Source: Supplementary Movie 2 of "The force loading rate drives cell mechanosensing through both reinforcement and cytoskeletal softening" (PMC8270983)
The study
The authors apply forces to cells by stretching their substrate, with optical tweezers and with atomic force microscopy, and ask which mechanical variable the cells respond to. They also film actin in cells that are not subjected to any external force.

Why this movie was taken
It is part of the basic description of actin movement in cells on substrates of different stiffness. This is the stiff case, glass coated with fibronectin; a companion movie shows a cell on a very soft (0.6 kPa) polyacrylamide gel. The cell is a mouse embryonic fibroblast transfected with LifeAct-GFP, which labels filamentous actin (shown in grey; brighter means more labelled actin). No drug or stretch is mentioned for this movie. Single panel, spinning-disc confocal, 60x water-immersion objective. The printed clock runs from 0 to 236 s over 60 frames, so about 4 s apart (the methods state imaging every 2 s for 4 min). Scale bar 10 µm.

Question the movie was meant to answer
Do actin features at the cell periphery move on a stiff substrate, and if so in which direction and how fast?

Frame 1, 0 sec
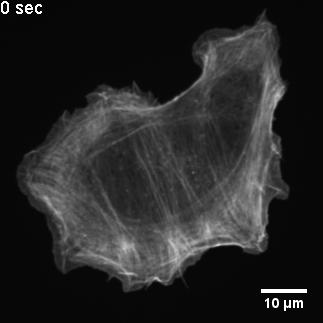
This fibroblast is gripping fibronectin-coated glass through integrins, and its actin cytoskeleton both pushes the edge out and pulls on those attachments. In fibroblasts generally, actin polymerising against the membrane drives thin lamellipodia, while polymerisation pressure and myosin II contraction carry the network back toward the cell centre as retrograde flow. Adhesions act as a clutch: proteins such as talin couple moving actin to integrins, so flow is slowed and force passes to the substrate. Glass barely yields, so tension should build quickly on each bond, and the balance between clutch slippage and reinforcement sets the flow speed. The movie asks whether peripheral actin moves here, which way and how fast, with no outside force applied.

The cell is already well spread, about 60 µm across, and looks contractile. LifeAct marks a dense peripheral band of bundles and arcs, with straight stress fibres crossing the sparser interior. Thick actin cables line the concave edges between protruding corners, as expected where a contractile cortex is strung between anchored sites, although adhesions and myosin are unlabelled. Faint, thin rims and short spikes outside the band are probably lamellipodia and filopodia, suggesting ongoing assembly. A single frame cannot show flow.

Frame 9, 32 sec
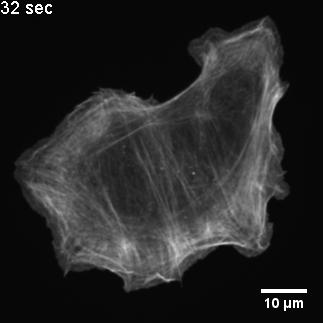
The fibroblast is adding actin at its edge while older peripheral actin slides inward and its load-bearing cables hold nearly still. At the lower corner beside the thick concave cable, a thin LifeAct-labelled sheet spreads about 1–1.5 µm in 32 s, and another fills the recess along the bottom edge up to the base of a spike. Such faint sheets fit branched, probably Arp2/3-driven networks pushing the membrane.

Behind the new bottom sheet, the bright ridge that first marked the edge moves about 0.8 µm inward (1.6 µm/min), so new actin appears outside a network that is moving back: retrograde flow. Along the upper-left margin the spiky fringe gives way to bundles parallel to the edge, and the outermost one moves about 1.2 µm inward (2.2 µm/min). The edge recedes with it, so flow and retraction are mixed there.

The concave cable shifts under 0.2 µm and the central stress fibres hold, as expected if adhesions on unyielding glass anchor their ends.

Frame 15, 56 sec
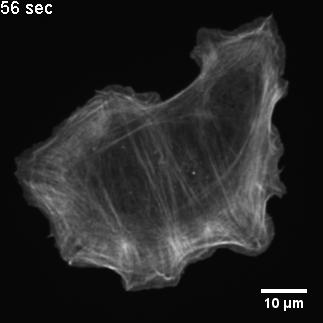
The fibroblast is switching neighbouring edge segments between protrusion and retraction, while peripheral actin keeps flowing inward beneath both. On the shoulder where the spiky fringe meets the concave cable, small folds seen from about 44 s open into thin, scalloped LifeAct-labelled sheets reaching 1–1.5 µm outward by 56 s. Branched assembly has probably overtaken the spikes there, and the bright folded edges suggest ruffles lifting where the sheet is poorly attached. The lower-left corner does the opposite: its pointed spike and rim pull back about 2–3 µm, leaving a bright actin spot at the tip, through local adhesion failure or stalled polymerisation. The lower-right corner rounds into a smooth lobe.

Along the bottom, the edge advances up to about 1 µm while the ridge behind it moves a further 0.5 µm inward (1.3 µm/min). These opposite motions cannot come from edge retraction. The outer bundle of the upper-left margin also continues inward, about 0.7 µm. The central stress fibres and concave cable barely move.

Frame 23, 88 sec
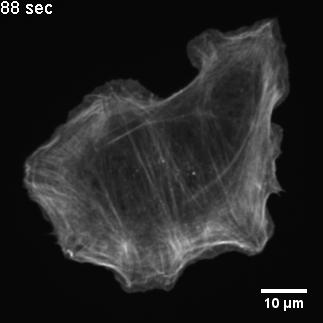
The fibroblast keeps redistributing its protrusive activity, and at the left corner retracting edge is being condensed into an actin arc. The thin sheet there pulls back about 2 µm (nearly 4 µm/min) and from about 72 s a bright, ragged LifeAct-labelled ridge gathers at the collapsed margin, just outside an older, parallel arc. This fits stalled assembly with lamellipodial actin compacted onto the network behind it, better than wholesale detachment.

On the upper-left shoulder the scalloped folds merge into a smooth dome about 1.5 µm further out, so those ruffles probably became a flatter lamellipodium. Thin sheet also fills out the upper-right flank, while the lower-right lobe shrinks.

Inward flow continues but slows along the bottom: the ridge moves 0.2–0.6 µm (roughly 0.4–1.1 µm/min) with sheet still outside it. The upper-left outer bundle moves about 0.8 µm.

The central stress fibres hold, but the oblique bundle below the shoulder draws its inner-left end back about 2 µm, and the long curved bundle on the right has drifted sideways toward the cell centre, about 1.2 µm since the start. Both suggest interior tension.

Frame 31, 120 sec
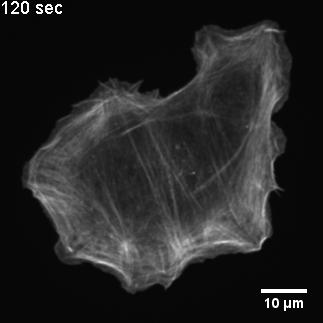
The fibroblast restarts protrusion at its left side while the arc left by the previous retraction moves inward, the clearest retrograde flow so far. At the left corner a faint LifeAct-labelled rim re-emerges from about 104 s, yet the bright ridge behind it travels 0.8–1.0 µm inward (1.4–2 µm/min). The lower-left corner re-protrudes a thin lobe from about 92 s, reaching 2–3 µm past its bright actin spot.

The shoulder dome proves short-lived, breaking up from about 100 s into a spiky fringe. Membrane draws back between the spikes, so branched assembly has probably stalled, leaving stiffer bundles such as filopodia or retraction fibres. At the upper-right tip a bright spike swings from pointing outward to lying across the flank, a pivoting bundle rather than inward flow.

The main central stress fibres hold, but two interior bundles withdraw along their length. The oblique one below the shoulder loses about 3–4 µm and its free end brightens, which favours contraction or recoil over simple disassembly. The inner end of the curved right-hand bundle retreats about 2 µm.

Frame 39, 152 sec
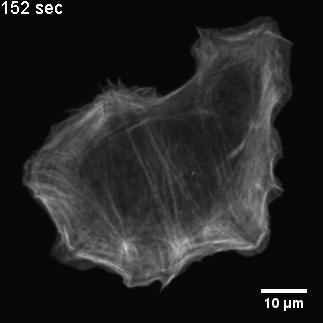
The fibroblast is losing one interior actin bundle by rapid shortening while its main central stress fibres stay in place. The inner end of the long curved bundle on the right draws back about 2 µm by 132 s, then runs along the bundle's own path at roughly 17–31 µm/min, about 10 µm in all by 152 s. The stub thickens and brightens, which favours contraction or elastic recoil after an anchor was lost over simple depolymerisation. A single elastic cable should recoil fastest at first; this gradual start suggests that attachments gave way in sequence or that myosin pulled, though neither is labelled. This is not peripheral retrograde flow. The oblique bundle below the shoulder shortens too, but slowly, about 1.5 µm.

At the lower-right corner a thin sheet emerges while the bright LifeAct-labelled rim behind it moves about 0.5 µm inward (1 µm/min). At the left corner the older arc also moves in 0.5–0.9 µm as the newer rim condenses into a second arc outside it. The lower-left lobe broadens, sheet webs the right-hand spike, and the upper-right spike keeps swinging.

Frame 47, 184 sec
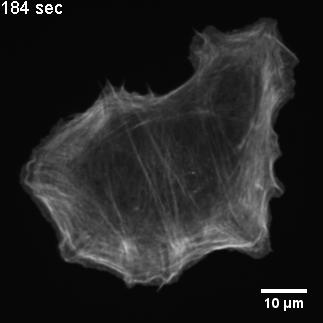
The fibroblast is again pairing outward assembly with inward actin movement at its corners, now more clearly. At the lower-right corner the thin sheet advances another 1–1.5 µm while the bright LifeAct-labelled rim behind it shifts about 0.5 µm inward (0.9 µm/min). At the left corner both parallel arcs move inward, the newer by about 0.4 µm and the older by 0.6 µm (0.8–1.1 µm/min), as a faint sheet emerges beyond them. Opposite motions at two sites favour retrograde flow over edge retraction or a single folding ruffle.

Protrusions elsewhere stay short-lived: the lower-left lobe collapses by about 1–1.5 µm, its margin brightening into a rim, and the remaining shoulder folds give way to isolated spikes. A new sheet webs the spike at the concave cable's upper end, and the upper-right spike keeps swinging.

The recoiling interior bundle shortens another 2 µm or so by about 160 s, then brakes sharply to roughly 3 µm/min as its stub fades into the flank. Braking fits spent tension or a remaining attachment, with disassembly possibly contributing. The main central stress fibres hold.

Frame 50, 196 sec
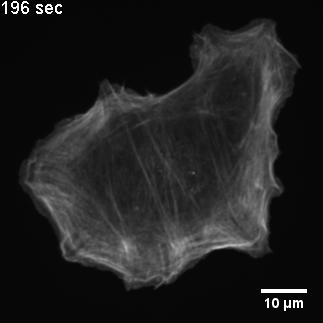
The fibroblast is rebuilding thin sheets where spikes had been left behind, and the lower edge again pairs assembly with inward actin movement. At the bottom corner the LifeAct-labelled sheet widens by about 0.8 µm, while the wavy actin ridge behind it shifts roughly 0.3 µm inward (about 1–2 µm/min, uncertain over 12 s). That fits new filaments being added at the membrane as the older network slides rearward.

On the shoulder, faint sheet webs the leftmost spikes into a pointed lobe as the spike nearest the concave cable shortens, so branched assembly probably restarts between surviving bundles. A faint sheet also broadens at the left corner, but the lower-right lobe narrows at its side to a point, with no clear further inward shift of its rim.

The stub of the recoiling interior bundle has nearly stopped and its contrast halves. The whole cell dims by about 9% over the same seconds, probably a small focus change, so only part of that fading can be disassembly. The main stress fibres still hold.

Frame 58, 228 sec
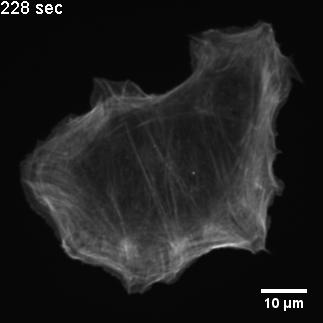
The fibroblast is rebuilding its shoulder lamellipodium across surviving spikes, while inward flow continues at every corner whether the edge there advances or retracts. Faint LifeAct-labelled sheet now spans the splayed spikes and reaches 1–2 µm further out, supporting renewed, probably branched assembly between older bundles. At the bottom corner the lobe extends about 1 µm, the neighbouring spike sweeping in about 3 µm to become its border, as the ridge behind moves 0.3–0.5 µm inward (0.6–0.9 µm/min). The left corner's parallel arcs drift inward by a similar amount with thin sheet outside them.

At the lower-right corner the sheet shrinks to a narrow spike, yet the rim behind it still moves in about 0.5 µm (1 µm/min), the same pace as when the sheet was growing. The rim closing the lower-left loop moves about 1 µm inward along with its edge, so flow and retraction are mixed there. The upper-right spike sweeps about 3 µm further along the flank.

The main stress fibres hold, but one of two fibres converging near the lower-left margin fades without visible recoil, through gradual disassembly or focus change.

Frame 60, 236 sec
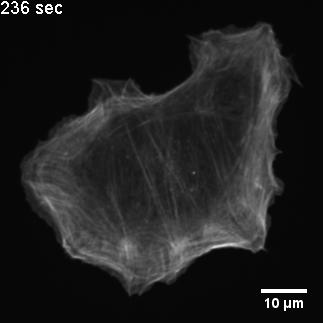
The fibroblast ends the recording still remodelling its edge by submicron steps in these 8 s. On the shoulder, the LifeAct-labelled sheet draws in beside the spike nearest the concave cable, sharpening a rounded lobe into a point, while the sheet between the other spikes holds. The bottom corner's lobe narrows between its two bordering spikes but still reaches about 0.5 µm further out, and the lower-right spike shortens by about 0.7 µm. The central stress fibres and lower concave bundle hold, and no new inward displacement can be separated from noise over this interval.

Across the movie, peripheral ridges and arcs moved inward at about 0.4–2.2 µm/min (7–37 nm/s) around most of the convex margin, through advance and retraction alike, while concave cables and central stress fibres crept far less. Continuous retrograde flow is the likeliest reading, probably from polymerisation and myosin pulling against adhesions on glass. In other cells, actin passes over adhesions at a similar 10–50 nm/s (PMC10733299). This movie alone cannot show how stiffness sets the speed.

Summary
This fibroblast combines a tension-bearing actin framework, probably anchored at integrin adhesions, with a margin where new actin is added outside a network that keeps flowing inward. Through 236 s the main central stress fibres and concave cables largely keep their positions, while LifeAct-labelled sheets a few micrometres wide come and go around them and total cell area stays constant within about 1%. On the shoulder, scalloped sheets open by 56 s, merge into a dome by 88 s, break into spikes from about 100 s, and are rebuilt between those spikes by 228 s. The left corner retracts by about 88 s, condensing actin into an arc; a second arc forms outside it by 152 s, and both move inward while thin sheet re-emerges beyond them. Ridges at the bottom, lower-right and upper-left margins move inward in the same way. Inside the cell, a curved bundle on the right drifts sideways for two minutes, shortens rapidly between about 120 and 160 s, and has faded by 236 s; an oblique bundle below the shoulder withdraws more slowly. Adhesions, myosin and forces are unlabelled, so the clutch mechanism is inferred.

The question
Yes. On fibronectin-coated glass, peripheral actin features move toward the cell centre around most of the convex margin, throughout the recording. Single ridges moved at about 0.4–2.2 µm/min (7–37 nm/s), and the longest-lived averaged 0.7–1.4 µm/min (11–23 nm/s) at the left, bottom, lower-right and upper-left margins. Concave cables and the upper edge ridge moved only 0.2–0.3 µm/min. The best evidence is where edge and ridge move oppositely: the bottom edge (0–56 s), left corner (104–228 s) and lower-right corner (132–184 s). The lower-right rim kept about 1 µm/min whether its sheet grew or shrank, so edge retraction does not explain it. Motion converges from opposite sides, so stage drift does not either. Elsewhere, actin moves over adhesions at 10–50 nm/s (PMC10733299), and flow in fibroblast lamellae is slower than in lamellipodia (PMC2535565). Movement within the faint outer sheets was not resolved, so faster flow there may be missed. One cell on glass cannot show stiffness dependence.

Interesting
1. The curved right-hand bundle drifted about 2 µm sideways toward the centre, then shortened about 12 µm, accelerating to roughly 30 µm/min before braking sharply near 160 s, its stub thickened. This could be recoil or contraction after anchors failed in sequence. I am moderately confident, since focus change or disassembly could contribute. Laser-cut stress fibres are commonly fitted as viscoelastic cables (PMC4559901), which recoil fastest at first; cutting similar bundles with and without blebbistatin, with labelled myosin and z-stacks, would show whether the slow start needs myosin.

2. The spike at the upper right swept several micrometres along the flank from about 92 to 236 s. Pivoting about a basal attachment, or sideways drift of an oblique bundle carried by retrograde flow, could cause this; lateral drift of filopodia in flowing lamellipodia is known (PMC7296148). The sweep is clear, but its cause is uncertain. Sparse actin speckles with an adhesion marker would distinguish them.

3. The left corner laid down two parallel arcs, each gathering at the margin between spells of sheet growth and then moving inward. Stalled protrusion may turn lamellipodial actin into lamellar arcs. I am confident of the sequence, but not of the mechanism. Imaging Arp2/3 and myosin II, then adding CK-666 or blebbistatin, would show whether arcs need branched assembly or contraction.

